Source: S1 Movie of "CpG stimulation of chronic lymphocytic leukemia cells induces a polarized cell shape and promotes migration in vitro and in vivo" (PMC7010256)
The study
The authors purify primary CLL cells from patients' peripheral blood (CD3+ cells depleted, more than 95% CD19+/CD5+), culture them with or without CpG oligonucleotides (types A, B or C), which are agonists of Toll-like receptor 9, and examine cell shape, motility in culture and homing in mice.

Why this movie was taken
It is the representative example of the time-lapse recordings used to score cell shape and track single cells. Cells in serum-free medium were filmed at 37°C and 5% CO2 after 48 h of culture. Single panel, transmitted light, no fluorescent marker. In the scoring, comma-shaped cells or cells with protrusions were called polarized and spherical cells non-polarized. The caption mentions no CpG, so this may be the untreated control, but that is unsure. 100 images, 110 s apart, about 3 h. No clock or scale bar in the frames shown; the paper's similar brightfield stills used a 20x objective.

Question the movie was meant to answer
What shapes do cultured CLL cells have, and how, if at all, do cells of different shapes move over time?

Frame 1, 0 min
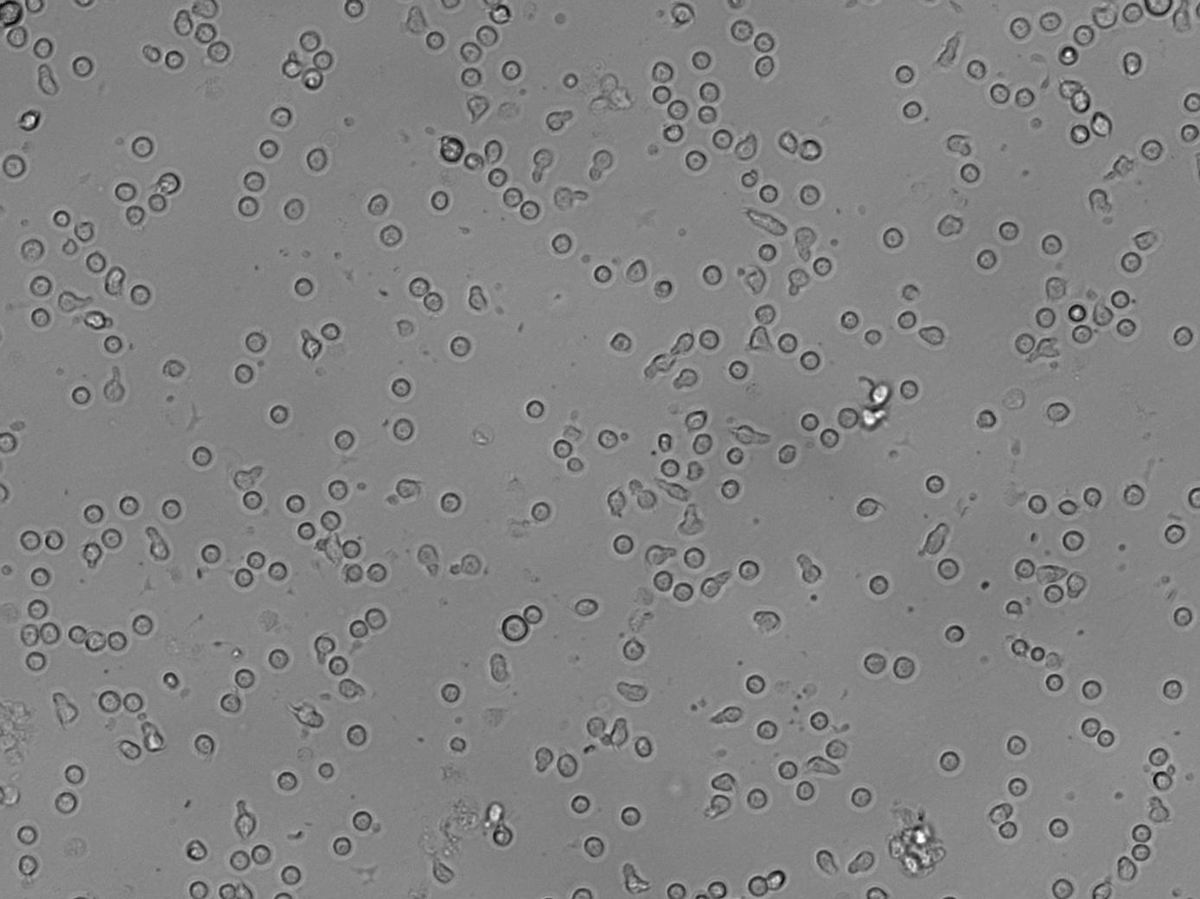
These are chronic lymphocytic leukemia cells, clonal mature CD5+ B cells that in patients travel between blood and lymphoid tissue, where they receive survival signals. To crawl, a lymphocyte must break its symmetry: in other lymphocytes, actin polymerization pushes out a front while myosin contraction gathers the rear into a tail-like uropod. A cell without this axis stays spherical, held by cortical tension. Here the cells have spent 48 h without serum, and possibly without CpG, so the movie tests whether they polarize and move by themselves, and whether shape predicts movement.

At the start the population is already mixed. Most cells are smooth spheres, lying singly or touching in pairs and short chains, while a sizeable minority are polarized: comma- or pear-shaped bodies with a narrow knob or tapered extension, and a few elongated cells with ragged, spiky edges. The knobs are probably uropods, but one still cannot tell front from rear, nor a crawling cell from one merely deformed or blebbing as it dies. Some cells have died, leaving pale, granular ghosts and clumped debris, as expected since CLL cells undergo spontaneous apoptosis in culture. The cells are spread sparsely enough for individuals to be followed, so displacement can now be matched to shape.

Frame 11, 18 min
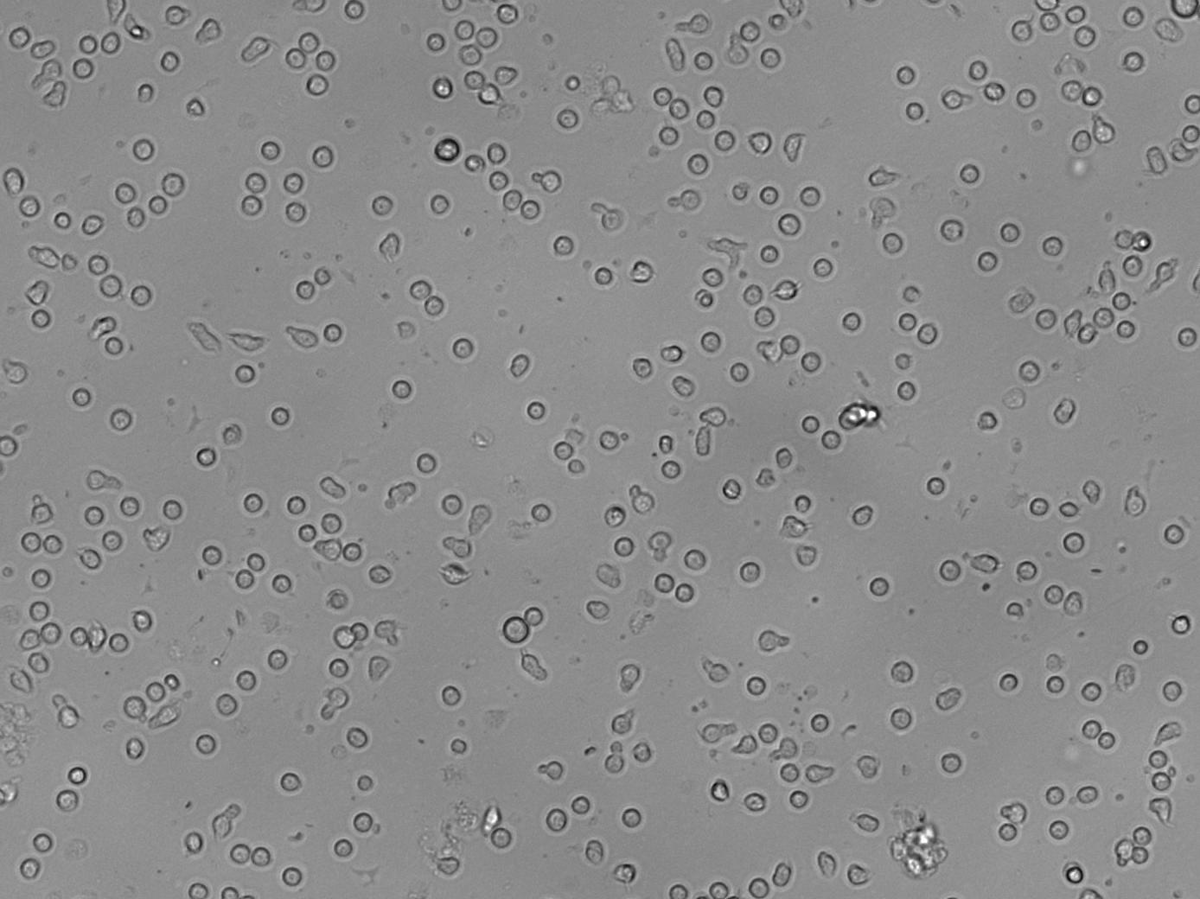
The cells have split into movers and stayers, and shape largely predicts which. Most spheres sit almost where they were, including the touching pair of spheres and the large cell with its neighbour, as do the dead ghosts, so flow is not carrying the field. Traced spheres typically end less than a tenth of a diameter from where they began. Traced polarized cells typically end about half a diameter away, and roughly one in seven more than two diameters away. The central cluster has thinned around its resting spheres, and one tailed cell upper right of the centre has crawled almost five diameters in 18 min with its narrow end mostly behind. This makes death-related blebbing an unlikely explanation for the shapes that travel.

Polarity does not guarantee travel, though. One knobbed cell below the centre reshaped repeatedly yet ended about one diameter away, and an elongated cell nearby also changed outline without going far. Probably their actomyosin is active, but the axis turns too often or grips the substrate too weakly for persistent crawling. A few spheres may have become polarized, but identities are hard to hold between frames, and the front is still unresolved. The overall mix looks similar.

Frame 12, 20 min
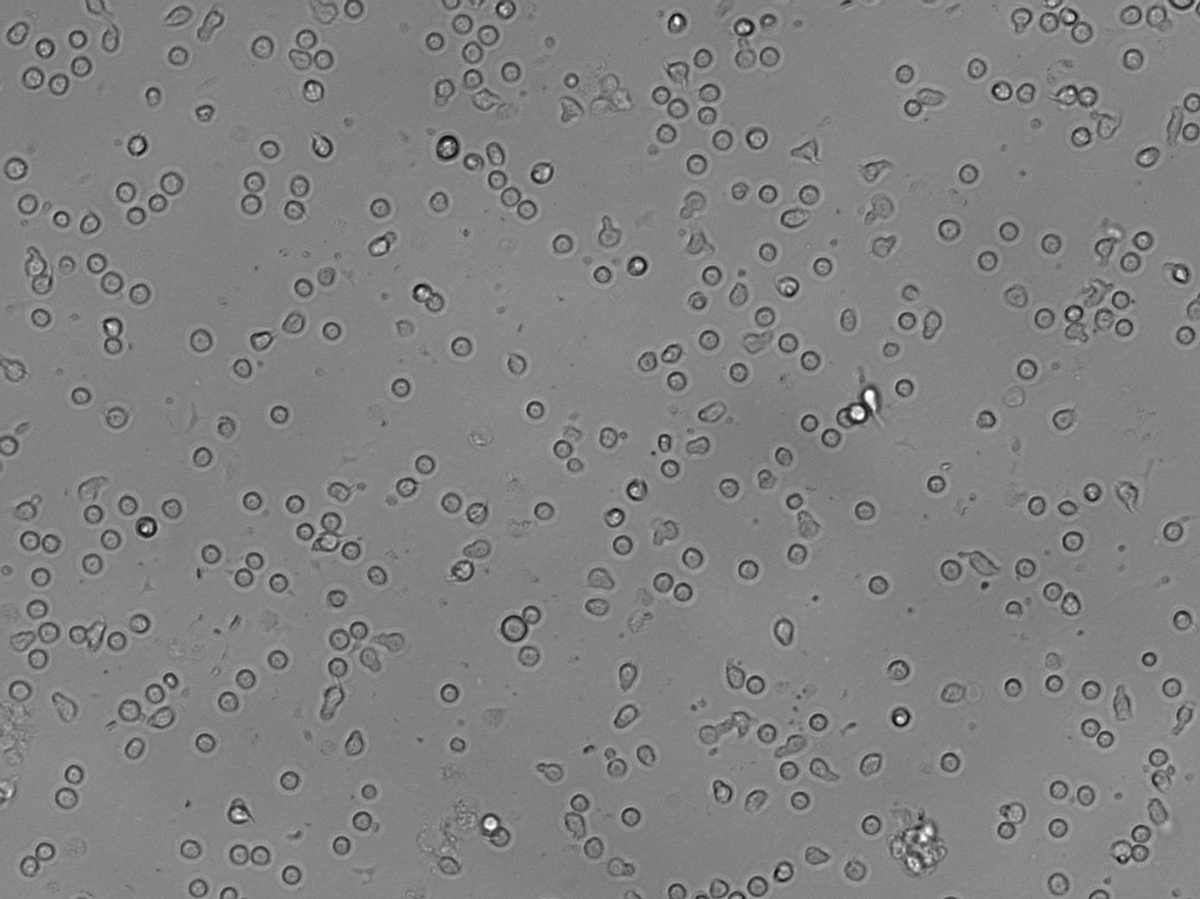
The polarized cells are remodelling their cortex within a single 110 s interval, and some lose their axis altogether. Beside the large resting cell, an elongated cell with a tail has become a smooth sphere almost in place; one of the elongated cells left of centre has done the same, and a knobbed cell near the middle has probably rounded too. So some spheres are recently polarized cells, and the earlier split into movers and stayers holds for current state rather than fixed cell type. Probably the protrusive front collapses and cortical tension rounds the cell.

Others keep an axis but redirect it: of two elongated cells in contact, one has turned and separated. Below centre, a knobbed cell has apparently absorbed its knob, its body shifting toward that side, so not every knob is a trailing uropod. Traceable polarized cells moved about one diameter or less, while the touching pair of spheres stayed put.

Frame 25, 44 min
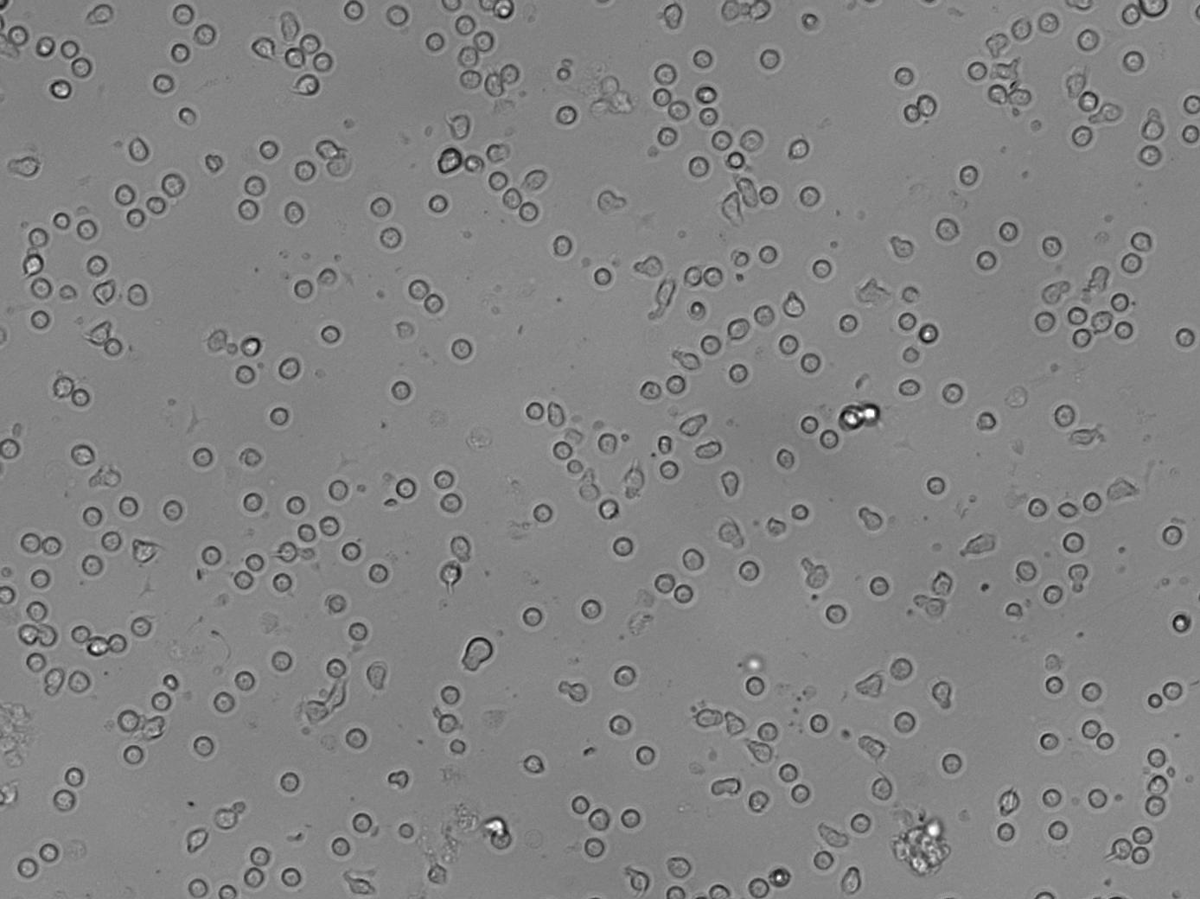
Resting cells can polarize and set off, the reverse of the rounding seen at 20 min. The large cell stayed spherical beside its neighbour until about 37 min, began to deform near 40 min, and by 44 min is pear-shaped and more than one diameter away, while the neighbour has hardly moved. A long rest followed by departure within minutes suggests that local actin assembly or a weakened cortex broke its symmetry, though the trigger is not visible. Its narrower lobe points the way it travelled, so it may be a leading protrusion rather than a uropod. Because of its size, it may not be a typical CLL cell.

The smaller cell that had rounded beside it apparently regrew a knob by 24 min, so rounding can be a pause. The second large, dark-rimmed cell also became pear-shaped but barely moved, so deformation alone does not give traction. Other polarized cells kept redistributing, while many spheres, including the touching pair, stayed put.

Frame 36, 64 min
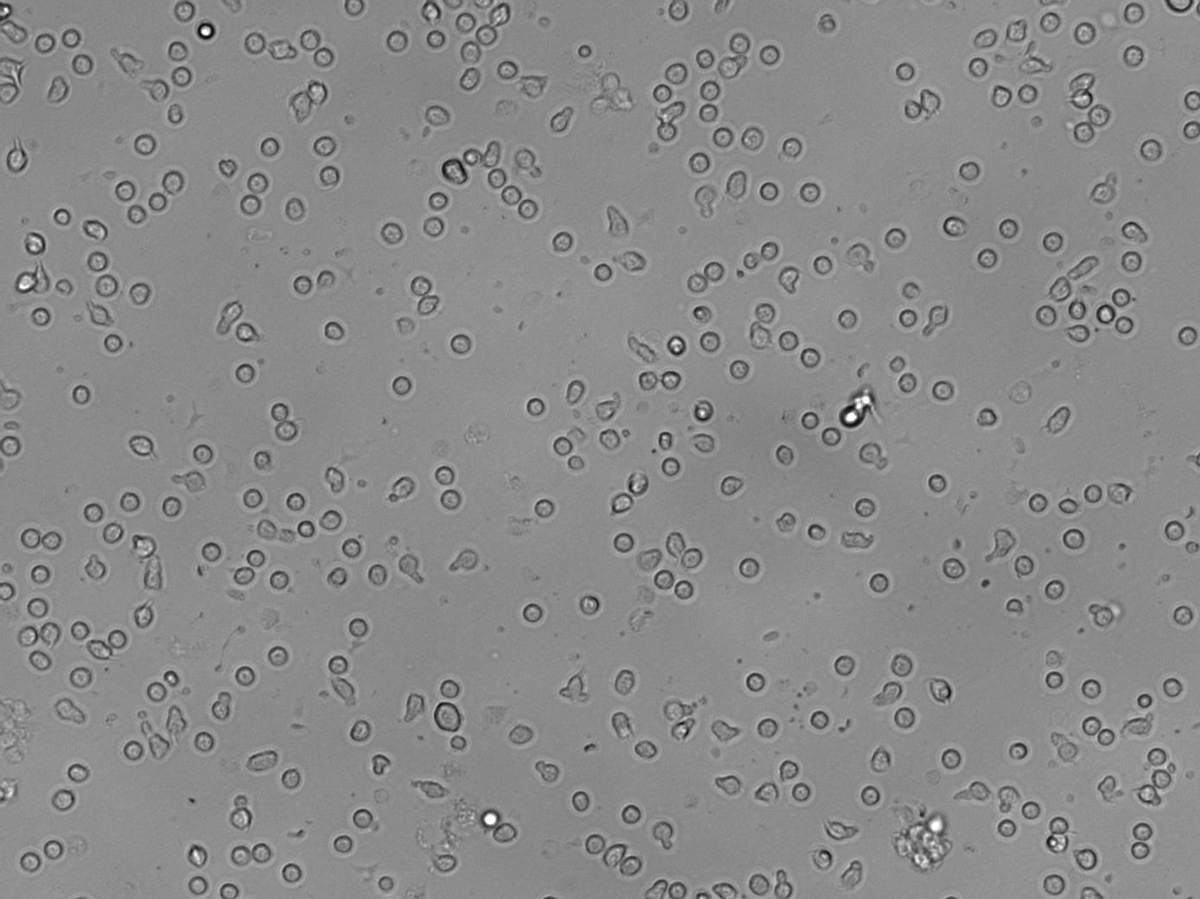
The large cell kept crawling but in bouts. It travelled fast until about 48 min, when it reached another resting sphere, and then slowed against it. It pushed a narrow lobe past that sphere from 55 min, and its body followed by about one diameter by 60 min. By 64 min it is a compact oval again. This supports the narrow lobe being a leading protrusion, probably actin- or pressure-driven, with the body then drawn after it.

Smaller cells also travel: a knobbed cell moved about two to three diameters to a sphere above the touching pair, reshaping on the way, while that pair and the ghosts stayed put. The second large cell still deforms with little net travel.

Looking round does not always mean being immobile. Right of the large cell, a knobbed cell stretched at 48-50 min, was round at 51 min, became dumbbell-shaped at 53 min, and then looked round or nearly so from 59 min. Even so, it kept shifting, and ended more than two diameters from its 51 min position. Its axis probably re-forms briefly between frames, though some passive shift is possible. Shape therefore predicts motion only moment by moment.

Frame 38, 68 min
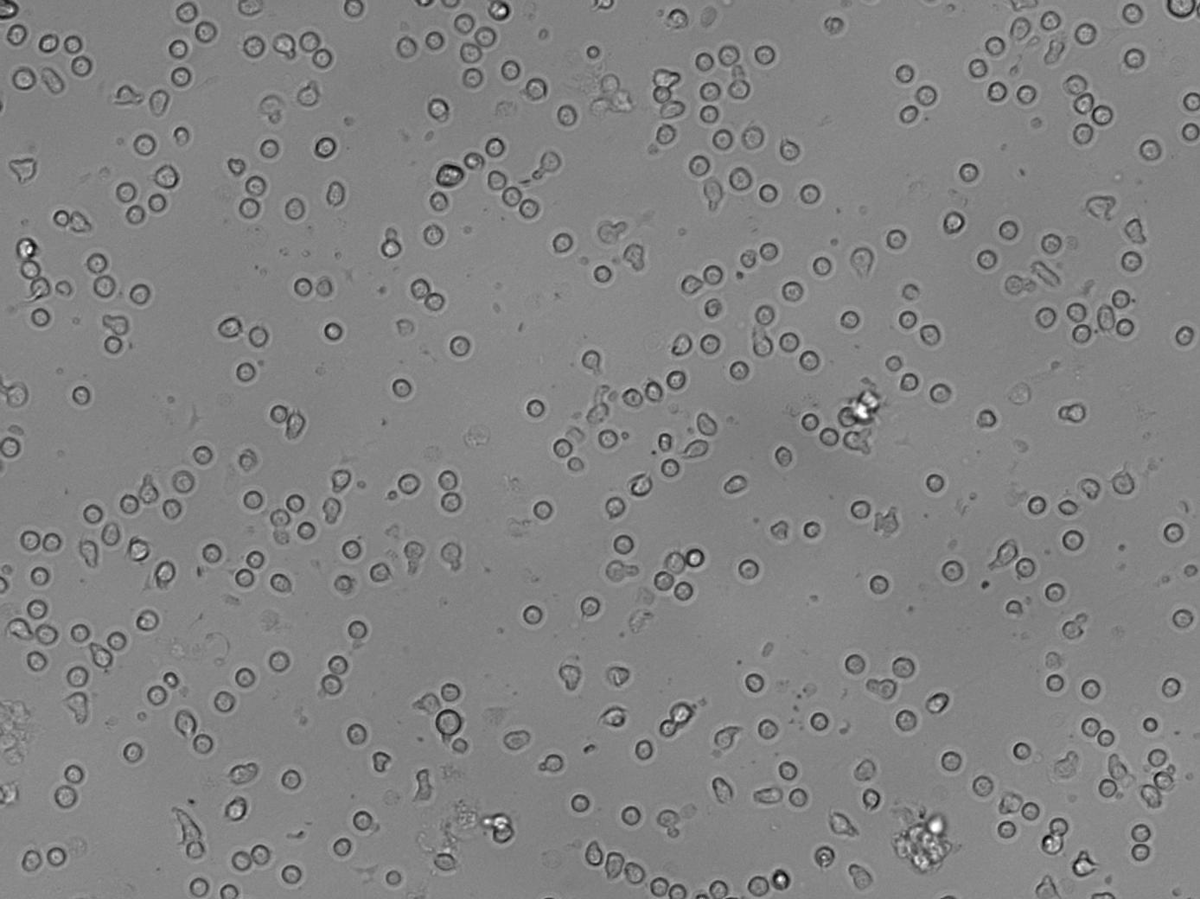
The cells are switching polarity on and off within minutes, often without travelling. The large cell kept its oval shape until 66 min and is now a sphere in place below the resting neighbour it had squeezed past, so its crawling has paused as it rounded. Below centre, a ragged, three-pointed cell rounded by 66 min and is comma-shaped again at 68 min. Right of centre, an apparently single sphere became pointed at 66 min and was round again by 68 min, with almost no net travel. This supports brief polarization in cells that look spherical in single frames.

At the small cluster near the centre, a pale cell crawled away by about one and a half diameters. Its taper, then knob, faced back toward the cluster, as expected of a uropod pulled in by rear myosin. Narrow ends can therefore apparently trail in some cells and lead in others. Beside it, another cell wedged in among the spheres, and the sphere it pressed against turned refractile, probably lifted or rounded up. Many isolated spheres stayed put.

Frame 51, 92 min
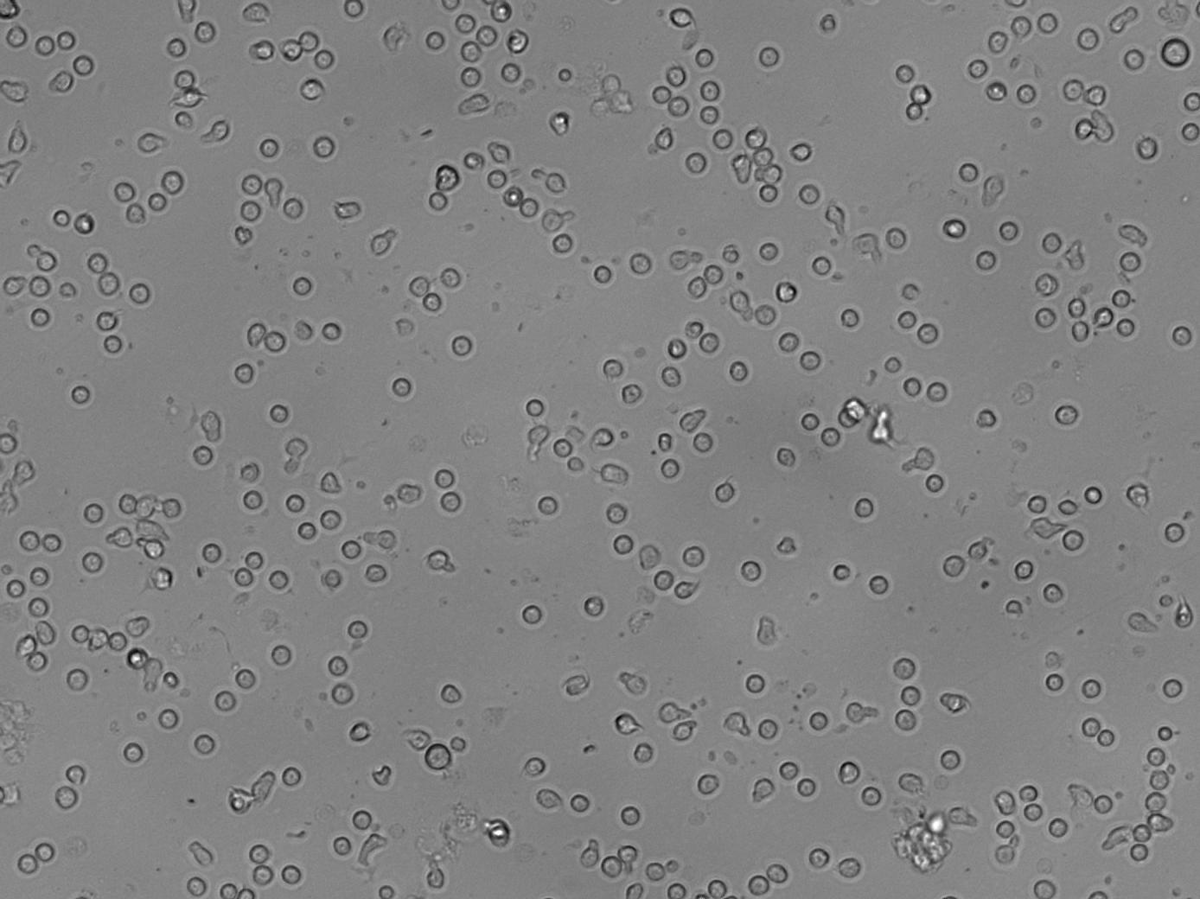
The cells are still switching between rest, remodelling in place and crawling. The large cell resumed moving after its brief rounding: it shifted about one diameter further from its resting neighbour by 84 min, then stalled, looking round or slightly egg-shaped. Small protrusions beneath it may have pulled it, or the polarized cell at its flank may have pushed it.

Below the centre, two polarized cells changed outline repeatedly but ended within about a diameter of where they began, so an active cortex without traction or a stable axis gives little travel. By contrast, a pale cell right of the central cluster crawled over two diameters into open ground between 84 and 92 min, its narrow end apparently trailing.

In that cluster, the wedged-in cell had left by 72 min and the refractile sphere regained its ordinary outline, so its disturbance was reversible. Another sphere there rested until 88 min and is now pointed, probably breaking symmetry. Many isolated spheres stayed put.

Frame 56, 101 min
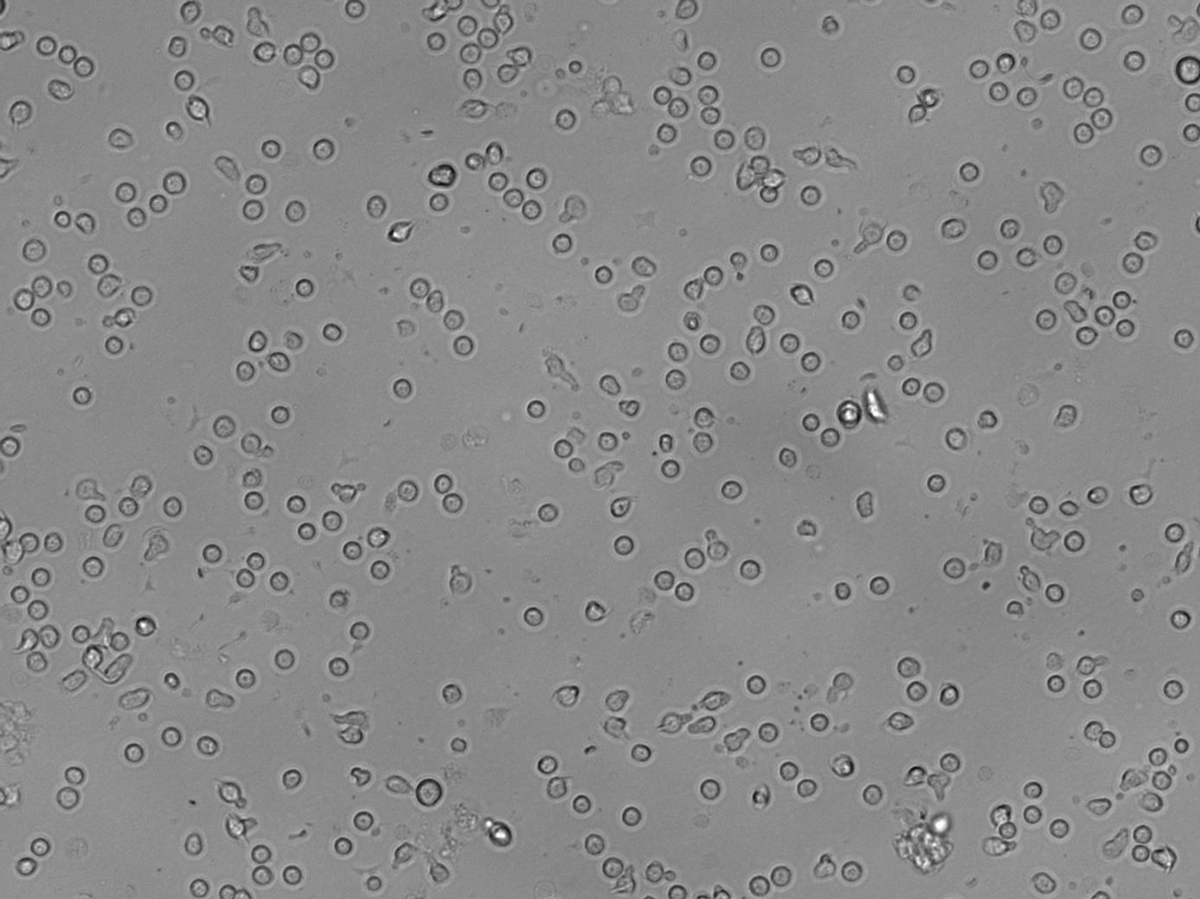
The polarized cells keep starting and stopping, and two neighbours left of the centre show how differently a bout can end. One elongated cell moved roughly a diameter, lost its tail by 95 min and has stayed round since, so rounding here lasts minutes and probably reflects a collapsed front under restored cortical tension. Beside it, a knobbed cell crawled about two diameters, mostly by 97 min, then slowed while keeping its axis. Its knob swung round to lie behind the moving body, as expected of a trailing uropod that myosin gathers in.

The large cell has moved over one diameter farther from its resting neighbour, with changes of direction. At 97 min it put out a long, thin extension from its underside, which shortened by 99 min as the body moved to where it had been. It is round again at 101 min. This favours self-propulsion behind its own protrusion. The small polarized cell touching it shifted from flank to top and back again and still accompanies it, so pushing may add to the movement but need not drive it.

Polarized cells have also regrouped around the lower-left spheres, while many isolated spheres held their places.

